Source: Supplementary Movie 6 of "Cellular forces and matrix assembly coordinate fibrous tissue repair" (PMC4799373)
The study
The authors embed NIH 3T3 mouse fibroblasts in type I collagen, let them form small 3D tissues suspended between flexible cantilevers, cut a full-thickness hole with a microdissection knife, and film what follows.

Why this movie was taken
To view labelled matrix and cells together at high resolution near the gap. No drug treatment is mentioned. Alexa-488 fibronectin was added during tissue formation; nuclei are stained with Hoechst. Two panels show the same field: left, one channel (cyan); right, the same channel with a second (green). From their shapes, cyan is taken to be fibronectin and green the nuclei; the colours are not labelled. The large dark area is taken to be the gap. Spinning-disk confocal, 63x, planes 3 µm apart; the methods describe maximal z-projections. Imaging began 12 h after wounding, one stack every 20 min; 17 frames would cover about 5.3 h if none were dropped. No clock or scale bar is visible.

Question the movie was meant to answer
How do fibronectin and cells at the gap edge change over time, and how do they relate to each other?

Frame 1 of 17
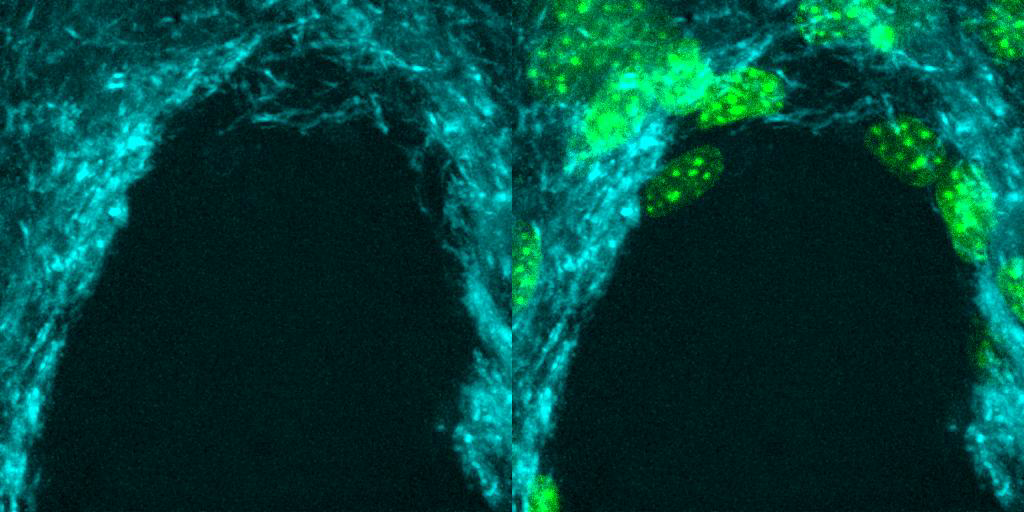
Fibroblasts at the edge of a wounded tissue have, 12 h after the cut, a fibronectin-rich margin around a gap that is still open. In this microtissue, NIH 3T3 cells grip type I collagen and fibronectin through integrins and pull with actomyosin, against the resistance of the cantilevers. Fibroblasts are known to stretch fibronectin dimers with this pull, exposing sites that let them join into fibrils, so the same traction can move cells, build matrix and draw it inward. The movie can test whether cells lead and fibronectin follows, or the reverse.

Along both flanks the fibronectin is dense, with many fibrils running parallel to the edge, as expected if tension is carried around the gap. At the curved end it thins to a few slender, wavy strands across a sparse zone, probably newer or less loaded matrix. Several oval nuclei, speckled with the chromocenters typical of mouse cells, sit at this end. One by the left flank and one by the right lie partly or wholly inside the fibronectin border, which suggests that cells already extend past the dense matrix. Because cell bodies, actin and collagen are unlabelled, the dark gap may not be empty, and one frame cannot show who leads.

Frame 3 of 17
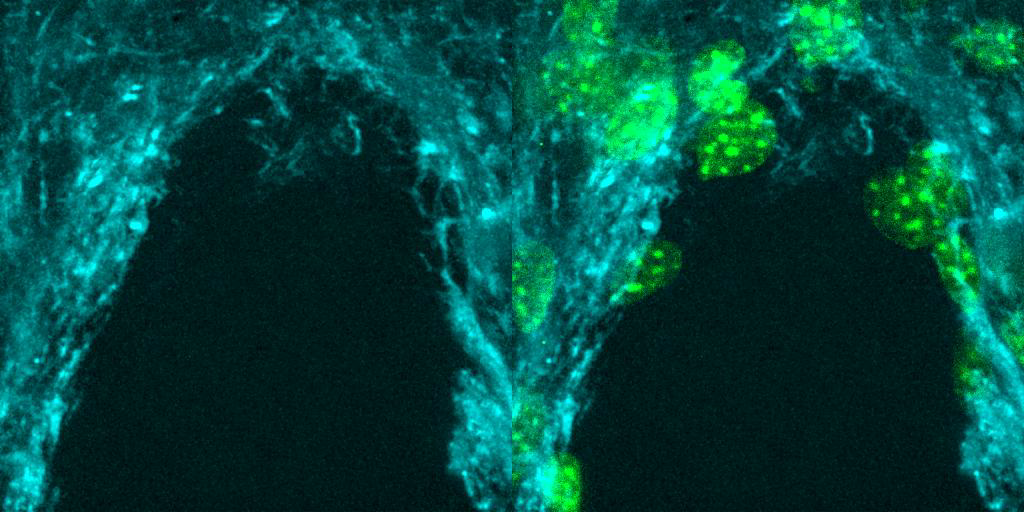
Fibroblasts at the margin are migrating along and past a matrix that moves far less, so over these roughly 40 minutes cells and fibronectin are not simply carried together. The nucleus on the left flank slid about its own length along the edge, away from the curved end, while the fibronectin beside it shifted only about a quarter of that, part of it a small shift of the whole field. That cell is probably crawling along the aligned fibrils, so although its nucleus lay inside the border, it was following the edge rather than crossing the gap. At the curved end, a nucleus advanced into the gap and became rounder, perhaps from lower stretch or a tilt in the projection; nuclei on the right flank also moved along the margin.

Both fibronectin borders crept inward, by roughly a fifth of a nuclear length, consistent with tissue contraction. The slender strands at the curved end changed from a loose span into short hooked pieces reaching farther into the gap. They look slack, which supports low tension there; cells probably pull and rearrange them, though detachment is also possible.

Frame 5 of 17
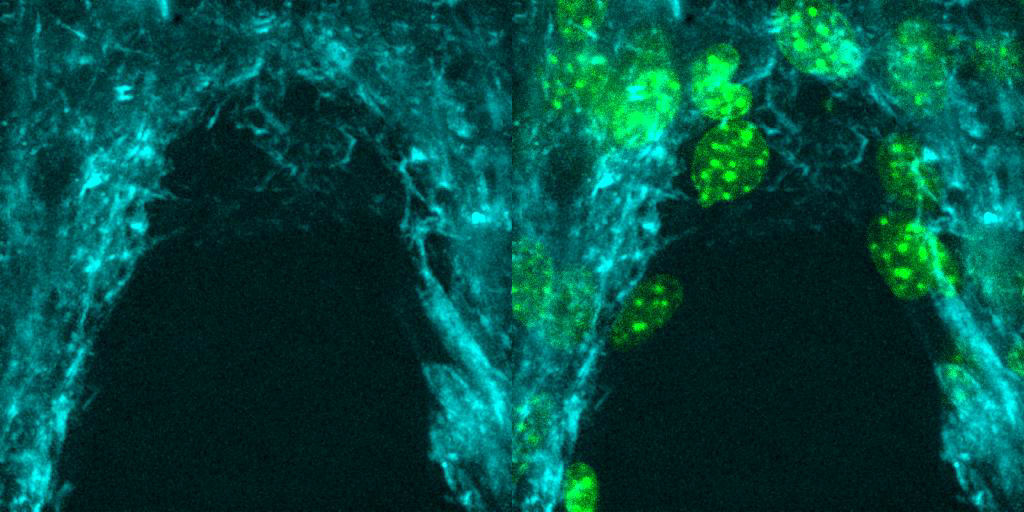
Fibroblasts at the curved end are now probably spreading a thin fibronectin web across the corner of the gap. The hooked strands persisted and joined into a branched network, which weakens detachment as an explanation. Ahead of it, sparse fibronectin built up over the two intervals into a faint, inward-curving arc between the flanks, just beyond the curved-end nucleus, which advanced only slightly. A concave arc anchored at both sides suggests a cell edge under tension, with traction drawing out fibrils beneath it. Because labelled fibronectin was added during tissue formation, this is probably relocated or retained material; fibronectin the cells secrete themselves would be invisible. A drift in imaging depth could also contribute.

Along the right flank, a large nucleus slid away from the curved end, separating from its neighbour, while a nearby fibronectin clump barely moved, so crawling along the matrix continues on both sides. The lower right matrix shifted inward more than the left, consistent with uneven contraction.

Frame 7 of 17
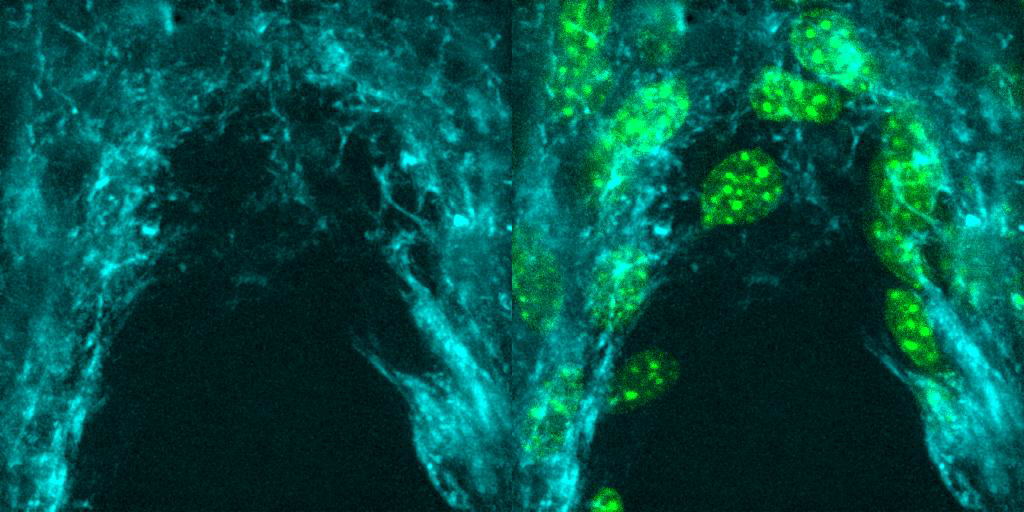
Fibroblasts at the gap edge are remodelling fibronectin faster than they stabilise it. Ahead of the leading curved-end nucleus, which advanced modestly, the front of sparse fibronectin moved farther into the gap. A slender strand formed there within one interval and then shrank to a short fragment, and the hooked network behind it broke into finer pieces. Unlabelled protrusions probably pull, fold and release fibrils, although shifts in depth could also hide some. The branched network noted earlier was therefore transient.

A second nucleus slid along the curved margin and lengthened parallel to it, which suggests a cell crawling around the edge.

On the right flank, a tapered fibronectin tuft extended steadily inward while the main bundle moved little. No nucleus sits at its tip, so a cell process may be drawing it out, or it may be peeling off under tension. A migrating nucleus narrowed as it entered the notch between the tuft and the bundle. Both flanks crept inward, consistent with continuing contraction.

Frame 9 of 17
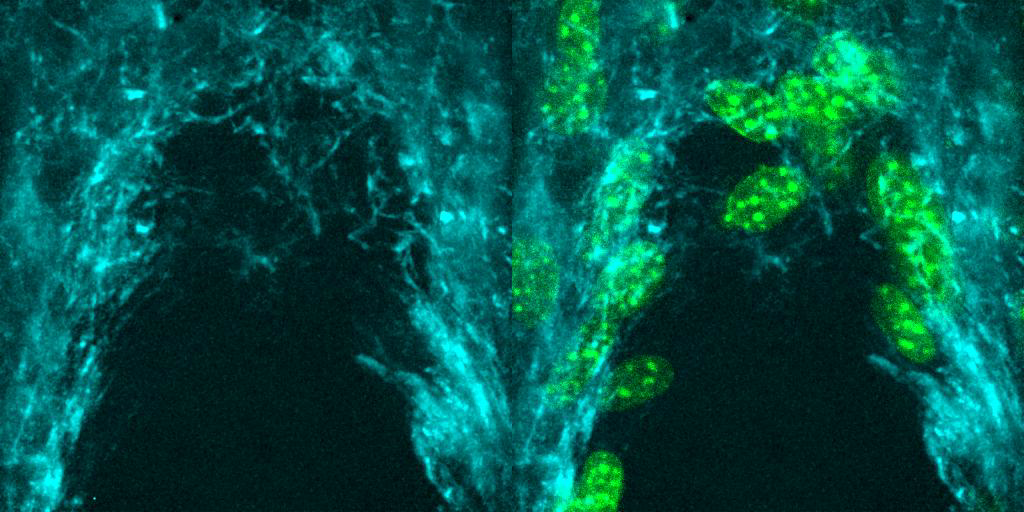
Fibroblasts are gathering at the curved end of the gap, and the tension on the fibronectin ahead of them is probably fluctuating. One nucleus rounded the left shoulder and travelled about its own length along the margin in about 40 minutes, joining the nucleus already there, while a more continuous fibronectin strand outlined the edge it had passed. A fainter nucleus then appeared between this group and the right flank. It may be a cell moving in from the flank or from another depth; its origin is unresolved. The left-flank nucleus that had been sliding away from the curved end stopped, and both dense borders nearly stopped creeping inward.

Ahead of the leading nucleus, which moved a little and elongated, sparse fibronectin first linked into a thin arch nearly spanning the flanks, then broke into a small branched cluster. Cells probably drew it taut until it detached or was gathered up, though a change in depth could also hide parts.

The right-flank tuft reached slightly farther for one interval, then drew back; its tip blunted and swung away from the curved end. That favours loss of tension there over sustained pulling.

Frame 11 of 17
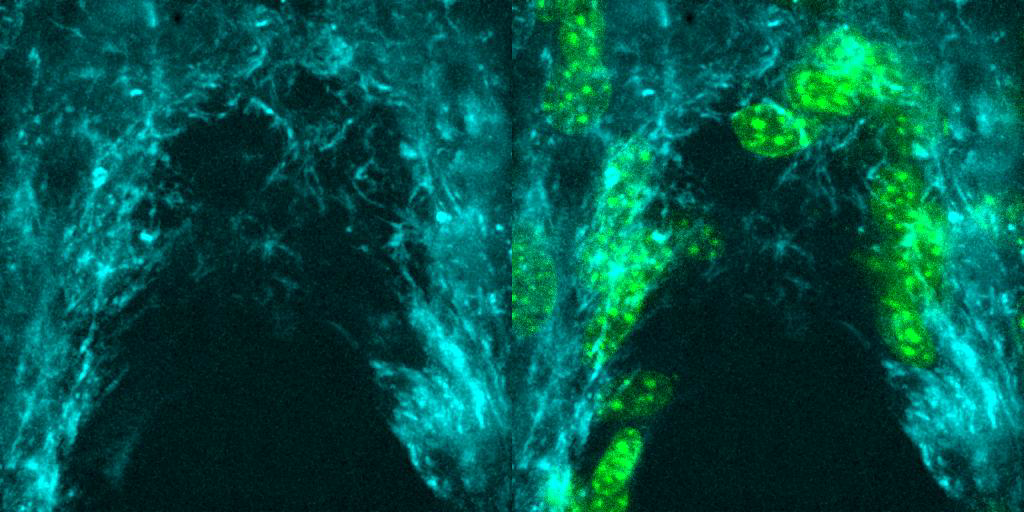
Fibronectin at the curved end keeps spreading and reorganising without the nucleus that had led into the gap, so the forward web does not need a nucleus beside it. That nucleus was gone within one 20-minute interval; its cell may have retreated into the cluster or right flank, or left the imaged depth, and its identity cannot be followed. A second nucleus then moved off the margin toward the vacated space and rounded, with a fibronectin strand draped along its edge. A faint nucleus also emerged from the left flank.

The sparse cluster farther out persisted and drew into a star with radiating fibrils, while faint fragments appeared beyond it. A star suggests pulling toward a focus, probably by unlabelled protrusions, though recoil of released fibrils could look similar.

The right-flank tuft merged into a fan as the dense matrix beneath bulged inward. The fibrils there are probably being gathered by contraction, with no nucleus visible at that front.

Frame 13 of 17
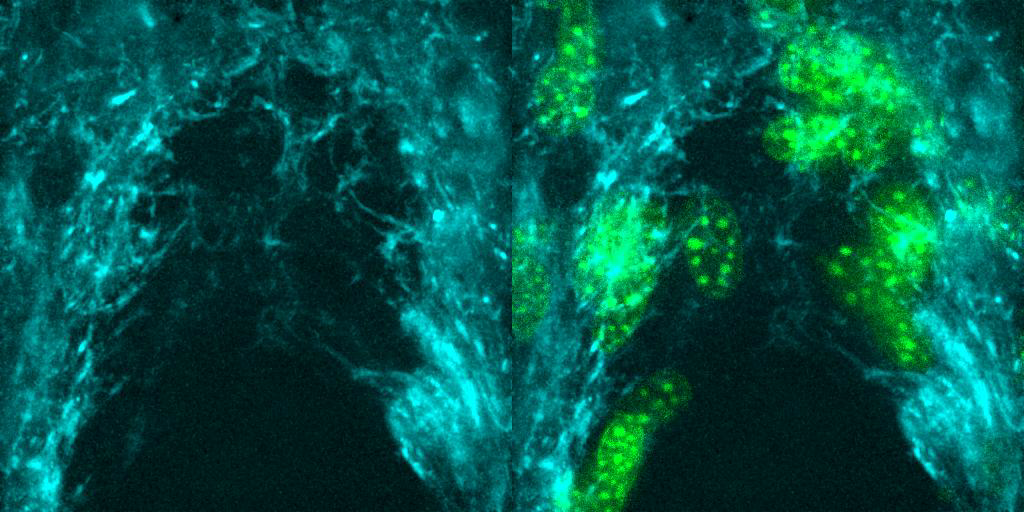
Fibroblasts are now entering the gap from its flanks, into space where sparse fibronectin was already present. The faint left-flank nucleus became a full oval with clear chromocenters within 20 minutes, then held its place with its long axis roughly along the flank. Fine fibrils run from the flank across it, probably where the cell grips them, although part of its appearance could be a rise into the imaged depth. Nuclear signal also bulged inward from the right flank. At the curved end, the exposed nucleus held still and then drew back into the cluster, so advance there remains reversible.

The star shrank to a compact focus as faint fibronectin built up beyond it. A thin strand ahead of the right-flank fan became continuous with the fan's tip, which narrowed to a point toward this web. That suggests local traction linking flank and web, beyond bulk contraction alone, probably by unlabelled processes because no nucleus lies along the strand.

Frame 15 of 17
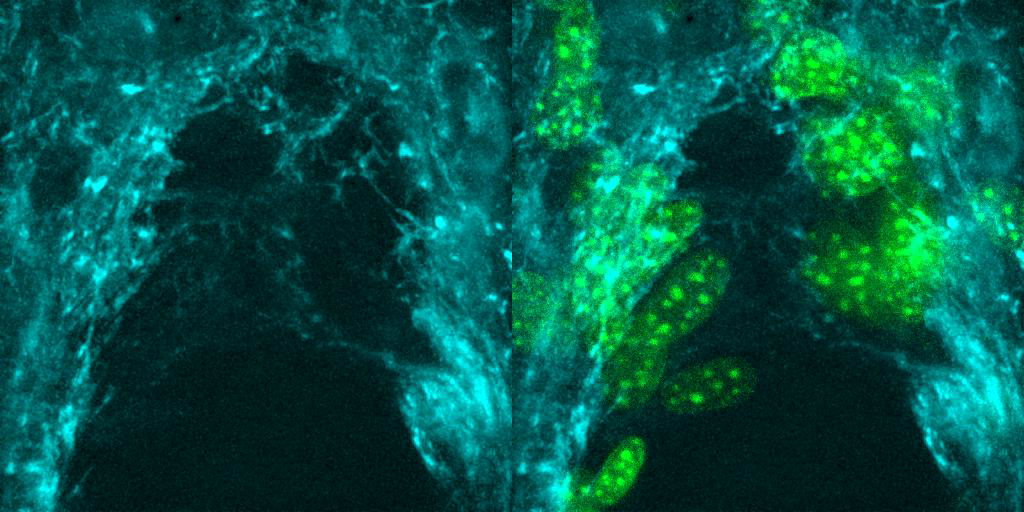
Fibroblasts from the left flank are now moving to the forward edge of the sparse fibronectin, so nuclei are catching up with a web whose own front has stopped advancing. The nucleus moving out is the one that slid along this flank early on and then paused for over an hour; its chromocenter pattern identifies it. It slid out across both intervals, about half its length, and now lies free in the gap. Its long axis points across toward the right-flank fan, which suggests its cell is stretching between the flanks, though its unlabelled body cannot confirm a bridge. The nucleus that had entered nearer the curved end moved little at first, then tilted and settled back against the flank, away from the curved end, within 20 minutes, so entry on this side is also reversible. Nuclear signal on the right bulged farther inward, and a rounded nucleus separated from the curved-end cluster.

The compact fibronectin focus dispersed into finer strands, so it was transient. The right-flank fan drew back slightly, by about a seventh of a nuclear length, while the left flank held still: inward creep on the right has reversed. The strand from the fan's tip lengthened as that tip withdrew by about a third of a nuclear length, while its far end stayed with the web. That fits a strand stretched between web and receding flank, though new fibril assembly could add to it.

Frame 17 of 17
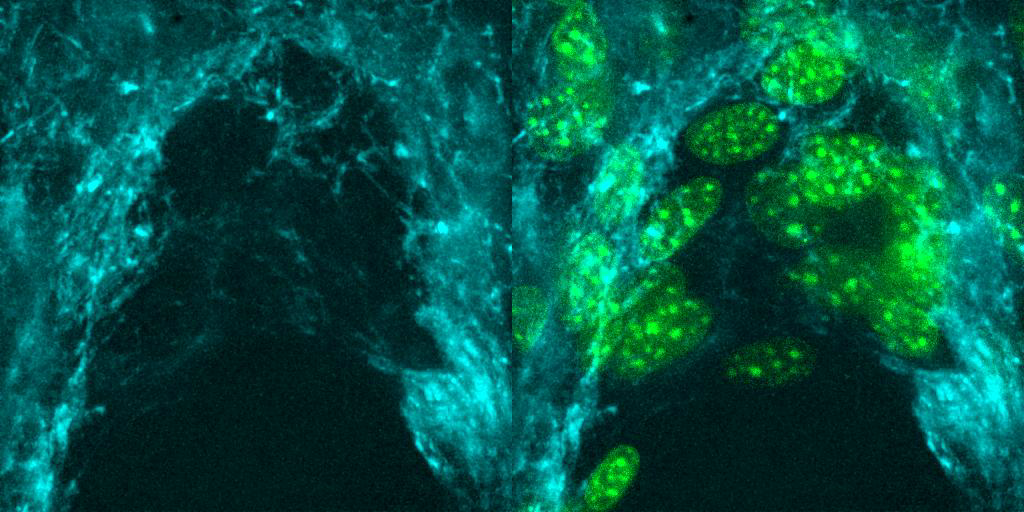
Fibroblasts are filling the corner of the gap from several sides, while the fibronectin between them stays thin and keeps turning over. The free nucleus crossed steadily toward the right flank, about three-quarters of its length in 40 minutes, and it kept moving as the strand from the fan broke back to a stub within the last interval. That cell's advance therefore did not need a continuous labelled strand; the strand was probably released or pulled apart. The fan stayed where it had drawn back to, and the web's front did not advance, so this filling comes from cells moving rather than from the matrix border closing.

Near the curved end, an oval nucleus appeared within 20 minutes in a space almost free of fibronectin. No neighbour vanished to supply it, so it may have risen from another depth. On the right, a nucleus emerged and stayed, and another became distinct beside the fan. The left-flank nucleus that had retreated slid a little farther along the flank, overlapping a second nucleus there, beside a faint new fibronectin arc, and the nucleus nearer the curved end came partly clear of the dense matrix.

Over the movie, neither partner always leads: sparse fibronectin can precede nuclei, and nuclei can enter nearly bare space. The gap remains open.

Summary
Fibroblasts at this wound edge probably pull on collagen and fibronectin through integrins and actomyosin, so their traction can both move cells and rearrange matrix. At 12 h after the cut, dense, edge-aligned fibronectin bordered an open gap, with sparse strands at its curved end. Times below count from that first frame, assuming none were dropped.

During the first 80 minutes, nuclei slid mainly along the flanks while neighbouring dense matrix moved less, and a thin fibronectin web spread ahead of the curved end. By 2 h 40 min, nuclei had gathered there and the web had begun linking, breaking and regrouping. By 4 h, nuclei from the flanks were entering the gap, and a strand joined the right-flank fibronectin fan to the web. The fan then drew back slightly. By 5 h 20 min, that strand had shortened to a stub, several nuclei occupied the corner, and one was crossing near the web's front. The web had advanced roughly two nuclear lengths, nearly all in the first 4 h. The right flank had moved inward about half a length at most and the left about a third, so the gap between them narrowed by about a sixth. It remained open. In two whole-tissue movies of the same study, gaps open at 12 h were closed by 24 h.

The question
The movie answers this partly. Fibronectin shows two behaviours: the dense flanks persist and creep inward, mostly before frame 7 on the left and frame 13 on the right, then stall or recoil slightly, while a sparse web advances and keeps reorganising (frames 1, 5, 9, 13 and 17). Nuclei move independently of the dense matrix, most clearly along the left flank in frames 1 to 7. Neither partner leads consistently: the web extends beyond nearby nuclei in frames 5 to 13, while nuclei occupy nearly bare space in frame 17. Advance is reversible for both. After about 4 h the web's front stops while nuclei move up to it. Cells probably pull out and remodel the web through protrusions, but their bodies, actin and collagen are unlabelled. Projection hides depth, labelled fibronectin misses newly secreted protein, and this is one field.

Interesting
Fibronectin-poor pockets may be spaces occupied by cell bodies. The left-corner pocket holds a nucleus in frames 2 to 6, lacks one there from about frame 8 to 16 while staying poor in fibronectin, and holds one again in frame 17. Confidence is low to moderate, because depth could mislead. A membrane label and unprojected stacks would test it.

The right-flank fan bulged inward with few or no nuclei visible within it (frames 9 and 13), then moved back outward by about a seventh of a nuclear length by frame 15 while the left flank held still. Pulling may come from cells elsewhere and then slacken, or the stretched matrix may relax. The movement is clear, but its cause is uncertain. Local laser cuts, myosin inhibition and wider imaging of cells and collagen could separate these.

One cell switched from following the flank to crossing the gap. Its nucleus, recognisable by its chromocenters throughout, slid about two lengths along the left flank in the first 2 h, paused for about 80 minutes, then turned and moved about one and a half lengths into the gap, after the web had spread. The web may provide adhesive footing or mark protrusions already present. The switch is clear for this nucleus; the link to the web has low confidence, given few cells and nuclei entering bare space. Tracking whole cells in many wounds, with fibronectin assembly blocked, would test whether the web promotes entry.

